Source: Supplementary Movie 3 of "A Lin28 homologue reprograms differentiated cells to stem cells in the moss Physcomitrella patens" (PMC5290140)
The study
The authors tag PpCSP1, a protein that shares domains with animal Lin28, with the yellow fluorescent protein Citrine and image it live in moss tissues. They also change the gene's expression and test what this does when cells of cut leaves change fate.

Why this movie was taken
Most of the paper's movies follow excised leaves; this one follows protonemata (the filamentous tissue) in ordinary growth, without cutting. The line is nPpCSP1-Citrine-3'-UTR #1: Citrine is fused to PpCSP1 at its own locus, with the native 3'-UTR kept. Left panel: bright field (BF). Right panel: PpCSP1-Citrine fluorescence of the same field in pseudo-colour, apparently dark blue for low and cyan to yellow for higher signal; no calibration bar is shown. The printed clock runs from 00:00:00 to 24:00:00 (read as h:min:s) over 97 frames, so about 15 min per frame. Scale bar 50 µm.

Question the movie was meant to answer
Where and when is PpCSP1-Citrine signal present in protonemata as they grow and their cells divide, and does it change over time?

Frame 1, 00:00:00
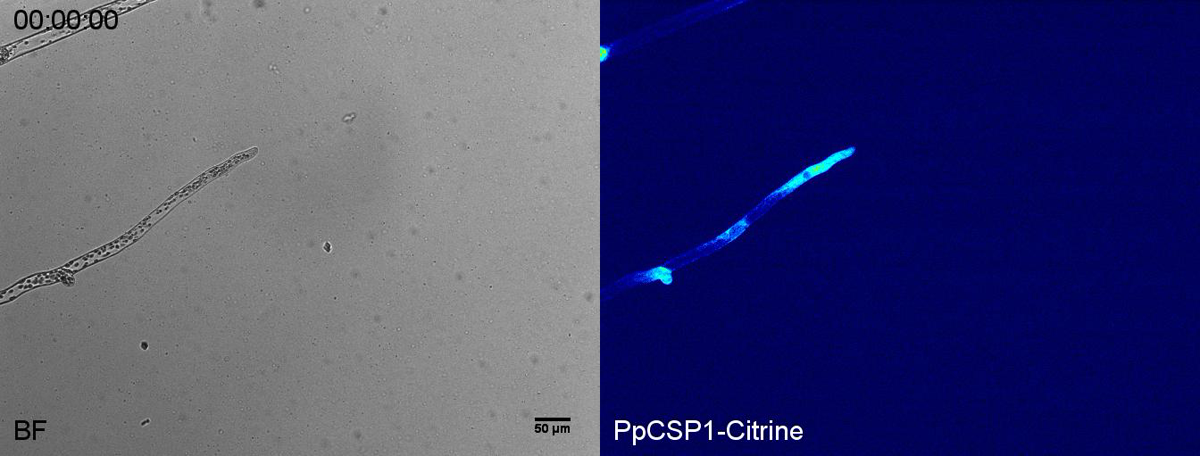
A moss protonema is a single-file filament that extends by tip growth. Its apical cell is a stem cell: it elongates at its dome and divides across its axis, renewing itself and leaving a subapical cell behind. Older cells can regain this role by bulging near their distal end and cutting off a side-branch initial. PpCSP1 has an RNA-binding cold-shock domain, as Lin28 does. Because Citrine is fused at the native locus with its own 3'-UTR, the signal reports protein abundance under near-normal control. The movie asks whether that abundance follows stem-cell status through growth and division, without wounding.

At the start, PpCSP1 is already unequal along the filament. The apical cell is richest, especially in its distal half, while the cell behind holds less, mostly near its distal cross wall. Further back, a cell has formed a short lateral bulge, probably an emerging branch, and PpCSP1 is high there and in the adjoining cytoplasm but low in the rest of that cell. The signal looks largely cytoplasmic; a round dim area in the apical cell is probably the nucleus, though a vacuole is possible. Part of the patchiness may simply show where cytoplasm is thick rather than pressed thin around the vacuole.

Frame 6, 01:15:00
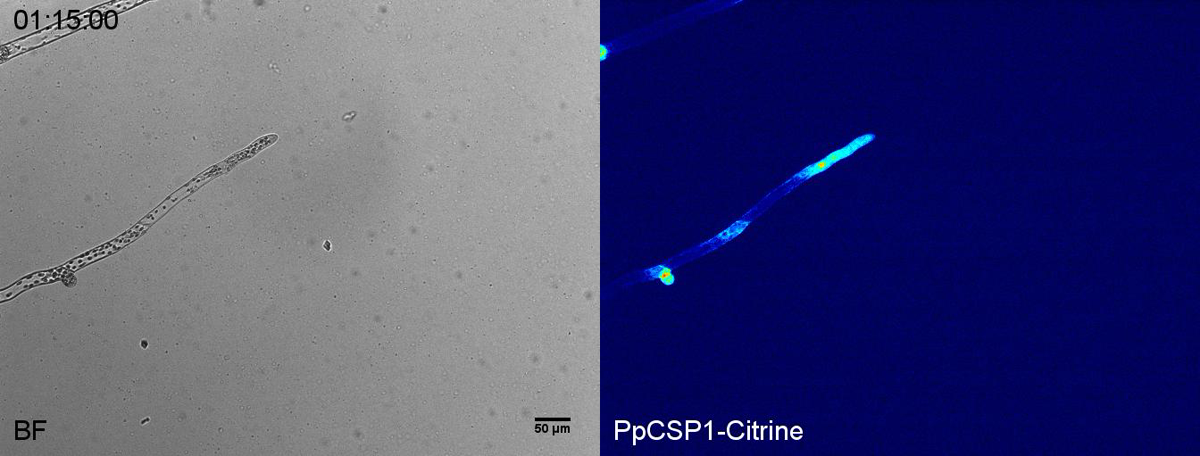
The lateral bulge is behaving like a new branch initial, and PpCSP1 becomes concentrated in it. Signal rises abruptly at its base by 00:30, peaks near 00:45, then shifts outward, so that by 01:15 the enlarged bulge is rich in protein and the adjoining parent cytoplasm is dimmer. This probably reflects a division cutting off the initial, with PpCSP1 kept mainly on the branch side, though no cross wall can be resolved. A rise within 15–30 minutes may owe as much to cytoplasm gathering around a dividing nucleus as to new synthesis.

The apical cell extends about 30 µm, a brisk rate for tip growth. Its round dim area moves forward with the tip until 01:00, which favours a nucleus, then is lost by 01:15 as a compact PpCSP1-rich spot intensifies there. Nuclear envelope breakdown, admitting cytoplasmic protein at mitotic entry, would explain this, but a focus shift could too. The subapical cell stays low.

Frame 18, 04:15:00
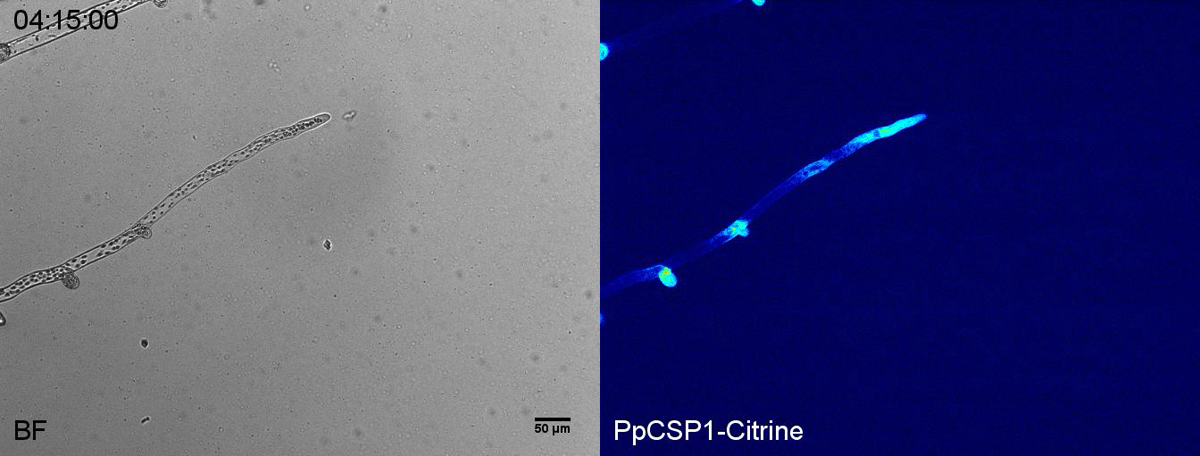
The apical stem cell has probably completed a division, and PpCSP1 ends up mainly in the daughter at the tip. The compact PpCSP1-rich spot peaks at 01:30 and fades from 01:45, when a small dim area, probably a re-formed nucleus, appears ahead of it; by 02:15 a second lies behind. A steep drop in signal then stays at the spot's former site as the front nucleus follows the tip, so the spot probably sat where the new cross wall formed. A peak that follows loss of the nucleus and marks the future wall fits PpCSP1 gathering at the phragmoplast, the structure that builds the cell plate; the authors report such enrichment in cut leaves of this line. The tip advances about 26 µm per hour, and its high PpCSP1 despite added volume suggests continued synthesis. The new subapical cell keeps less, mostly near its distal end.

The older cell behind no longer stays low. PpCSP1 strengthens at its distal end as a slight bulge begins there around 02:15–02:30; the bulge is clear by 03:15 and rich in signal by 04:15. Accumulation thus accompanies branch outgrowth, though gathering cytoplasm, dense with chloroplasts there, could contribute. The first branch initial stays rich in PpCSP1 but grows little.

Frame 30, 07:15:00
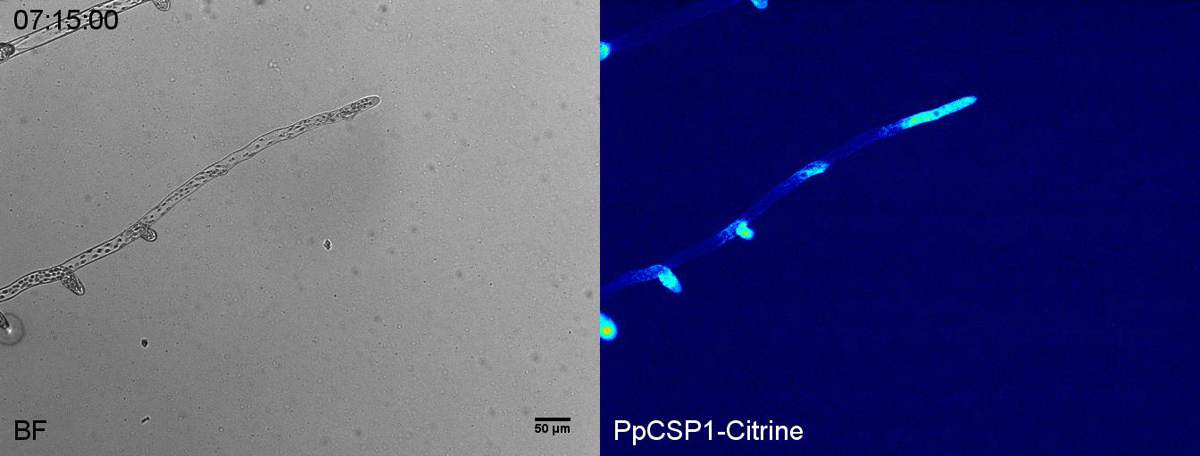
The apical stem cell probably divides again, about 5.5 h after the last division and faster than the roughly 2.2 divisions per day measured in dark-grown caulonemata (PMC4049778). Its nucleus trails the advancing tip until 06:30 and disappears at 06:45; at 07:00 PpCSP1 condenses into a compact spot in a zone cleared of chloroplasts, and by 07:15 a small dim area, probably a re-formed nucleus, lies ahead of a sharp drop in signal at the spot's site. This sequence fits mitosis followed by PpCSP1 gathering at the phragmoplast. PpCSP1 was already scarce in the rear of the cell, so unequal inheritance of cytoplasm, thinned there by a large vacuole, may explain much of the difference without rapid degradation. The tip averages 25 µm per hour but slows from about 29 to 22 around the division.

The younger branch repeats the first one's sequence: PpCSP1 peaks at its base around 05:15–05:45, then ends up mainly in the enlarged bulge while the parent dims, strengthening the case for a division that cuts off an initial. The first branch now clearly elongates. The earlier subapical cell gathers PpCSP1 distal to its nucleus near the far cross wall, where branches formed before, with at most a slight swelling.

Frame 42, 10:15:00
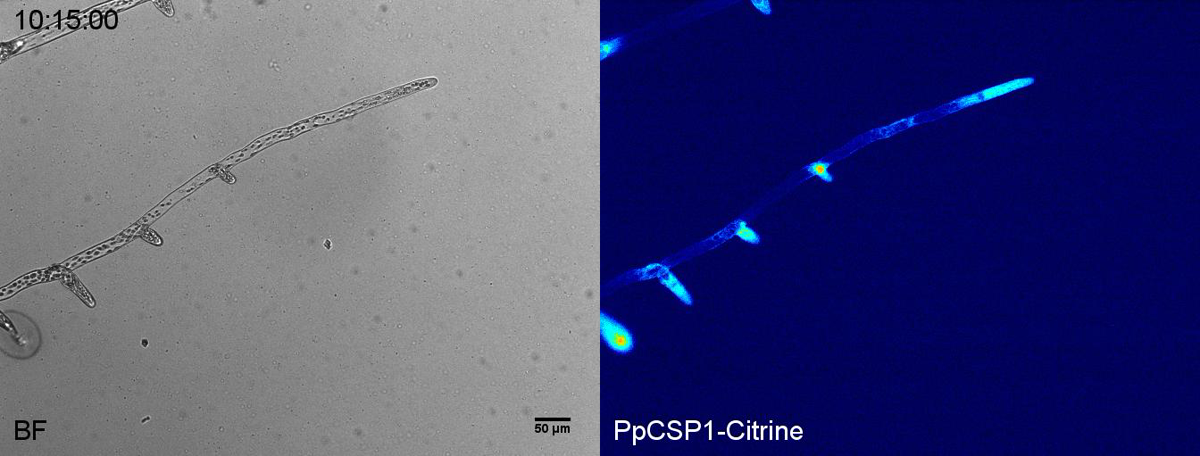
The cell that gathered PpCSP1 beyond its nucleus is now becoming a branch-forming stem cell, the third to do so. Its wall bulges slightly from about 07:30–07:45 and clearly by 08:15, after the distal signal had built up for several hours, so local PpCSP1 enrichment came before outgrowth. The sharp peak comes later: the nucleus, visible in bright field as well as by its lack of signal, stays put until about 09:15, then becomes hard to trace as signal rises nearer the branch base from 09:45 to 10:15 and the parent cytoplasm dims. The nucleus has probably moved to the base and entered mitosis, with cytoplasm gathering around it; two daughters are not yet visible.

The apical cell extends nearly 30 µm per hour without obvious division, its nucleus following. PpCSP1 stays high toward the tip, but the cell's rear, rich at 07:15, thins until it is no brighter than the cell behind; a narrow band of signal remains between them, probably at the new wall. Vacuole expansion and forward movement of cytoplasm could explain this without degradation. The first branch elongates more slowly, about 8 µm per hour, still rich in PpCSP1.

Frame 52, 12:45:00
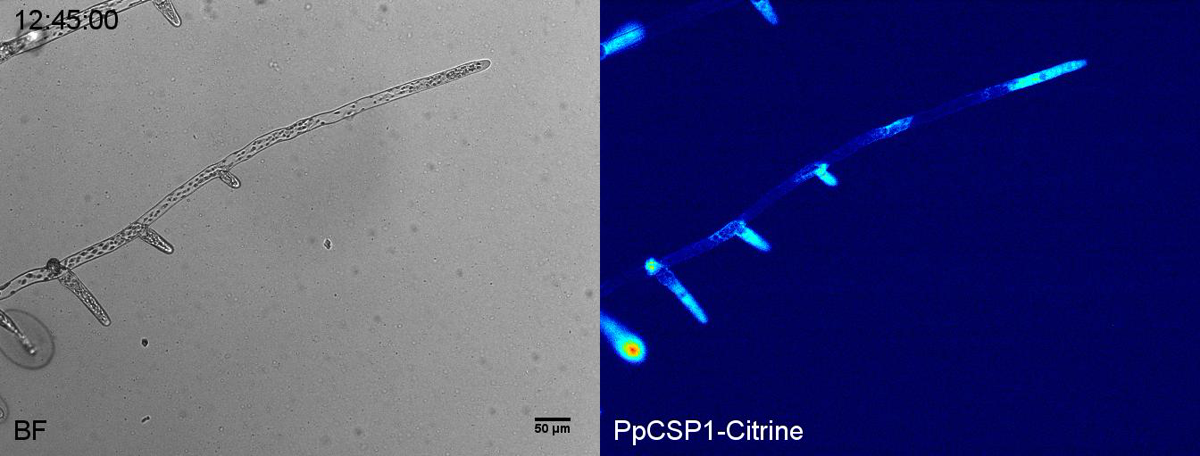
The apical stem cell probably divides a third time, about 5.5 h after the last. Its nucleus follows the tip until 12:00 and disappears by 12:15; at 12:30 PpCSP1 condenses into a compact spot in a chloroplast-free zone, and by 12:45 a dim, probably re-formed nucleus lies ahead of a sharp drop in signal at that site, with a fainter one behind. The previous division's wall is now visible in bright field as an oblique line where its own spot had been, which supports reading these spots as cytokinesis. The tip speeds up to 33–35 µm per hour, then slows to about 25 at division.

The third branch's basal peak fades by 11:30, leaving PpCSP1 mainly in the bulge, as expected if the initial has been cut off. In the next cell toward the tip, whole-cell signal is about 45% above its 08:15 level, and the gain lies at the distal end around the nucleus, perhaps preparing a fourth branch.

The first branch's parent forms a second initial. A dark knob swells beside the branch base from about 10:30; chloroplasts clear from the parent by 12:15 as PpCSP1 condenses at the knob's base, peaking by 12:30, so a division is probably cutting it off. The first branch speeds up to about 14 µm per hour.

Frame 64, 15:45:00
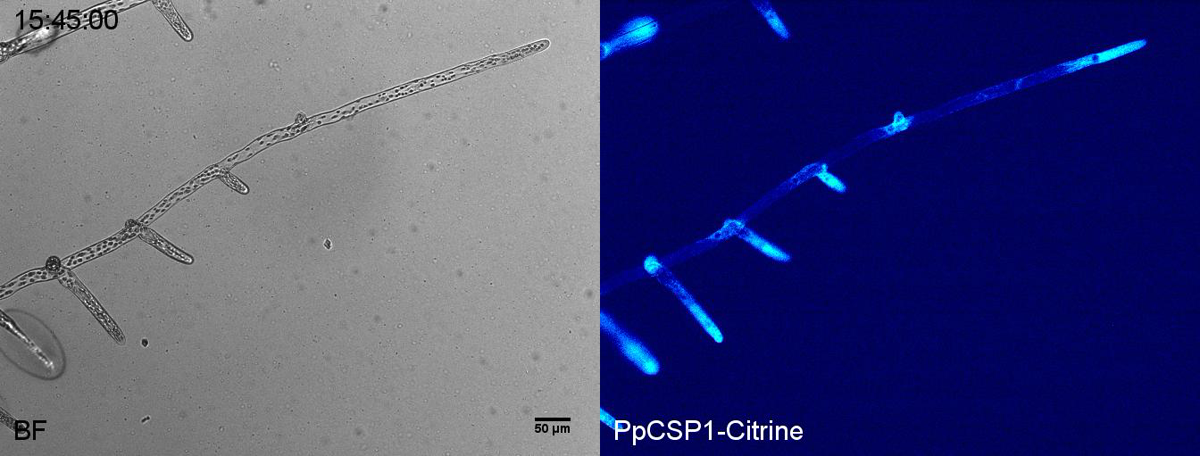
The first branch now behaves as an apical stem cell in its own right, probably making its first division as a growing filament. Between 14:15 and 14:45 PpCSP1 condenses into a compact mid-branch spot, fading from 15:00 and leaving the tip half richer than the rear. This repeats the main tip's division pattern, though no new wall or daughter nuclei are resolved. The branch tip advances about 12 µm per hour.

The predicted fourth branch emerges: its wall bulges faintly from about 13:30 and distinctly by 14:15, from the side opposite the earlier branches. PpCSP1 enrichment again came first.

The knob on the first branch's parent keeps its PpCSP1 while the parent cytoplasm is nearly empty of it, as expected for a second initial already cut off. The second parent grows a similar dark knob from about 14:45, its distal cytoplasm enriched in PpCSP1 beforehand.

The main tip advances about 30 µm per hour, its nucleus following, while the rear of its cell thins in PpCSP1. A narrow band of signal stays where the sharp drop formed, supporting a cross wall there.

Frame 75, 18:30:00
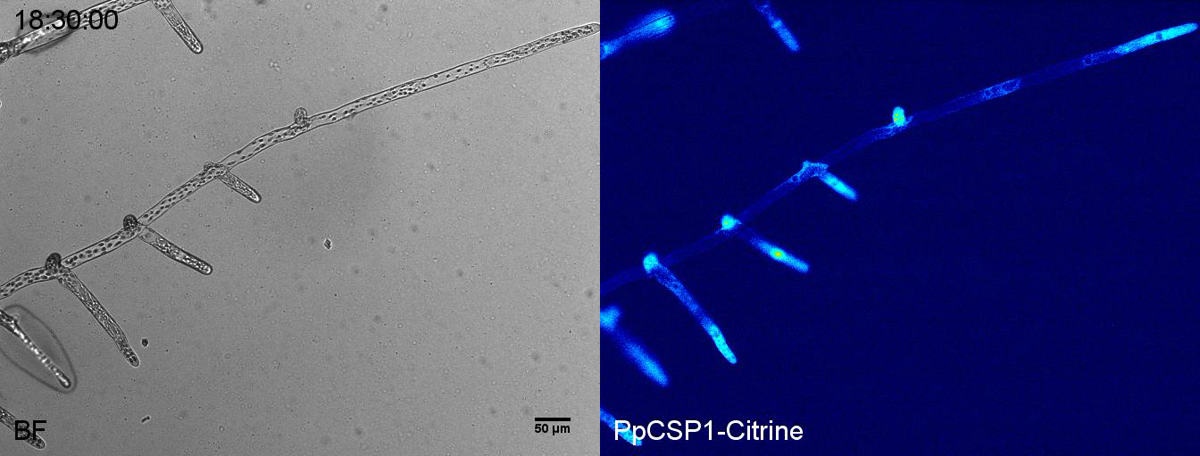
The main apical stem cell probably divides a fourth time, about 5 h after the last. Its nucleus follows the tip until 17:15, PpCSP1 condenses across that site at 17:30, a front nucleus reappears by 17:45, and by 18:15 a sharp drop separates a rich tip cell from a poorer subapical cell with its own dim nucleus. The tip slows from about 31 to 23 µm per hour as this happens. The wall of the previous division has become visible in bright field as an oblique line.

The fourth branch shows the basal PpCSP1 peak at 16:15–16:45, then retains the protein while its parent dims, so its initial has probably been cut off. The second parent's knob does likewise, peaking at 17:30 as the surrounding cytoplasm dims. A third parent starts a second initial too: PpCSP1 thickens along its wall opposite the branch, which swells from about 17:15–17:45 into a small knob by 18:30.

The second branch develops a compact mid-branch spot at 18:30, probably its first division as a filament. In the first branch, a PpCSP1 boundary stays roughly fixed after 17:00 while the tip advances, consistent with a wall.

Nearer the main tip, an older subapical cell enriches PpCSP1 around its distal nucleus, perhaps preparing a fifth branch; no bulge shows.

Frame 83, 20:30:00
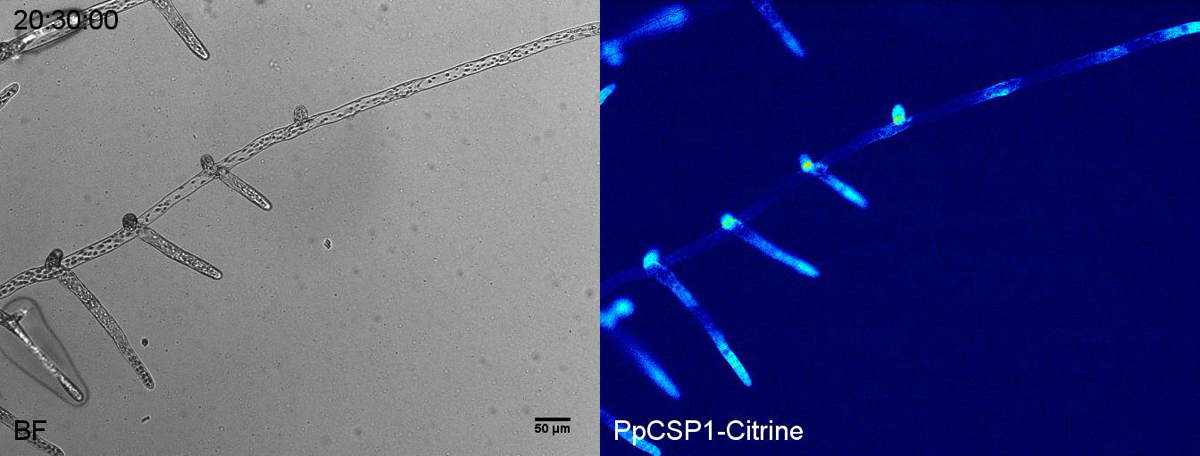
A third parent cell is now cutting off a second branch initial, so repeated branching from one cell looks like a regular behaviour here. The small knob opposite the third branch enlarges steadily from 18:45, then signal condenses abruptly at its base by 20:15, peaking at 20:30 as PpCSP1 and chloroplasts clear from the parent. Gathering of cytoplasm around a dividing nucleus probably explains the speed better than synthesis alone.

The second branch's compact spot fades by 19:00, leaving a richer tip half and poorer rear, as expected after its first division, though no wall is resolved. The first branch speeds to nearly 20 µm per hour. Its apical cell is rich at the tip but thin at the rear, while the cell behind keeps PpCSP1 distally, resembling the main filament.

The main tip grows out of view after about 18:45. Behind it, the fifth candidate strengthens PpCSP1 distally until a slight thickening of its wall may be starting at 20:30; the gain over the whole cell since 13:45 is nearly twofold, more than cytoplasm shifting along the cell would give.

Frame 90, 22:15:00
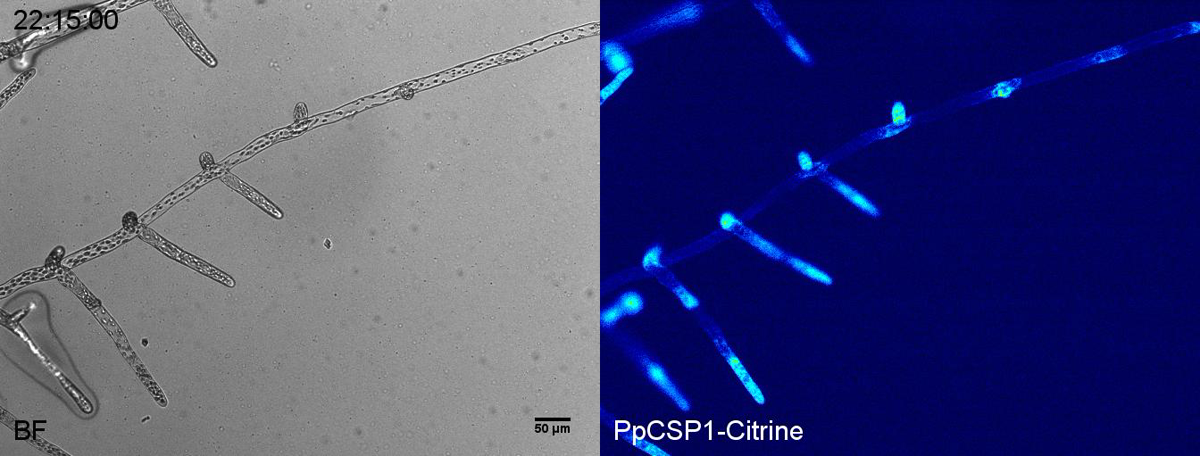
The fifth branch predicted by distal PpCSP1 enrichment now emerges. The wall bulges from about 20:45 and a small knob is clear by 21:30; by 22:15 the protein has drawn in from a broad distal patch to a compact spot there. Again enrichment came first. The initial is probably nearing division, with cytoplasm gathering around its nucleus, but no separation is visible yet.

The second initial on the third parent has probably been cut off. Its basal peak narrows to a band across the base at 20:45, probably the phragmoplast or new cell plate, and fades by 21:00. PpCSP1 stays high in the knob, while the parent keeps only a faint network, perhaps around its own re-formed nucleus.

The first branch's apical cell probably divides a second time: its nucleus is lost at 21:45 as PpCSP1 condenses into a compact spot behind the tip, which softens by 22:15. That is about 7 h after its first division, slower than the main filament's rhythm. The cell behind has been concentrating PpCSP1 and chloroplasts at its distal end, and a small dark bulge appears there at 21:45–22:15, so this branch is starting a branch of its own.

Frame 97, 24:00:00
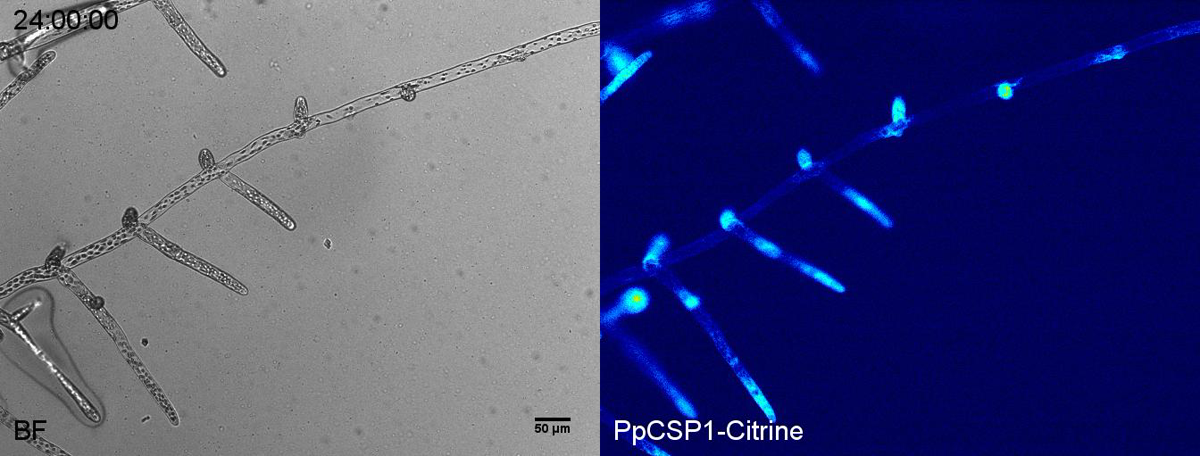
The fifth branch initial has probably been cut off. PpCSP1 condenses into its knob by 22:45, peaks at 23:00–23:15 and stays high there, while the parent cytoplasm clears to a faint strand. The cell nearer the main tip repeats the earlier steps, its distal patch contracting into a slight swelling that begins about 23:00, probably a sixth branch. Beyond it, the rear of the main apical cell loses PpCSP1 and a dim round nucleus appears by 22:45–23:15, the state that followed earlier divisions; a fifth division has probably happened just out of view.

A fourth parent starts a second initial: opposite the fourth branch, PpCSP1 concentrates beneath the wall, which bulges from about 22:45 and is rich in signal by 24:00. In the first branch, the cell behind the apical pair develops its dark knob into a rounded, PpCSP1-rich secondary initial. The apical division there looks complete: a sharp drop stays in place while the rich tip cell advances nearly 20 µm per hour. The first parent's second initial, elongating since earlier, now extends as a short filament.

Over 24 h, PpCSP1 follows stem-cell status: retained in tip cells, low in most subapical cells, and restored locally before branching. Cytoplasm gathers there, but whole-cell signal also rises; synthesis and slower degradation cannot be told apart.

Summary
A moss protonema grows from an apical stem cell that extends at its tip and divides across its axis. Older cells can regain stem-cell behaviour as branch initials. PpCSP1 follows this cycle. At 00:00 it is high in the main tip cell and a young branch bulge, and lower in the cell between. The tip then extends 25–32 µm per hour and probably divides near 01:30, 07:00, 12:30 and 17:30, slowing to 22–25 µm per hour each time. The nucleus disappears, PpCSP1 condenses into a compact spot where the new wall will lie, then stays mainly in the tip daughter. The subapical daughter keeps a distal patch around its nucleus. New branches begin to bulge there around 02:15, 07:30, 13:30, 20:45 and 23:00, preceded or accompanied by PpCSP1 enrichment. The protein then peaks at the branch base and remains in the initial while its parent dims. Four parents start second initials, from about 10:30, 14:45, 17:30 and 22:45, and growing branches repeat the main tip's pattern. Divisions are inferred from nuclei, spots and lasting signal boundaries; at two main-filament sites an oblique wall later becomes visible in bright field.

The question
The movie answers where and when PpCSP1 is present clearly, but explains the changes only partly. PpCSP1-Citrine is persistently high in the main filament's apical cell and in branch initials, and low across most of each subapical cell (00:00, 07:15, 12:45). It changes over time: local signal rises before visible branching (third branch, 03:00 to 07:30; fourth, 08:15 to 13:30; fifth, 14:15 to 20:45), peaks around probable divisions, and falls in parents afterward (22:15 to 24:00). Before branching, signal summed over the whole cell rises by about 25%, 45% and nearly 100% in these three cells, mostly at the distal end, so crowding of cytoplasm alone is unlikely to explain the rise; the display scale is uncalibrated. The movie cannot separate synthesis from slower degradation, and does not test whether PpCSP1 causes branching. One main filament was followed, and its tip left the field at about 18:45. A second filament's tip, out of focus, dims after 13:30; focus makes this hard to judge.

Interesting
1. Subapical cells seem to branch on a schedule. Cells probably born near 01:30, 07:00, 12:30 and 17:30 bulge about 6, 6.5, 8 and 5.5 h later. In most cases this falls within about an hour after the tip's next division, so cell age, distance from the tip or being second behind it could set the time. Confidence is moderate, from four cells in one filament. Marking walls and nuclei across many filaments, then ablating or slowing the tip, would separate these.

2. One parent can make a second initial, on another side of the filament from the first, roughly 10–12 h later. The remaining parent first rebuilds its distal PpCSP1 and may thereby restore branching competence. Confidence is high for the first three parents, lower for the fourth, which only bulges. Three-dimensional imaging with wall and nuclear markers would confirm it.

3. PpCSP1 appears excluded from interphase nuclei and condenses at probable cytokinesis, in a zone cleared of chloroplasts at the future wall. The authors report PpCSP1 at the phragmoplast in cut leaves, which would explain this. It could bias inheritance toward the stem-cell daughter, or merely reflect organelle-free cytoplasm. Confidence is fairly high for exclusion and timing, low for active partitioning. Ratio imaging against a free cytosolic fluorophore, with nuclear and microtubule markers, would test this; photoconvertible PpCSP1 would separate inheritance from synthesis.

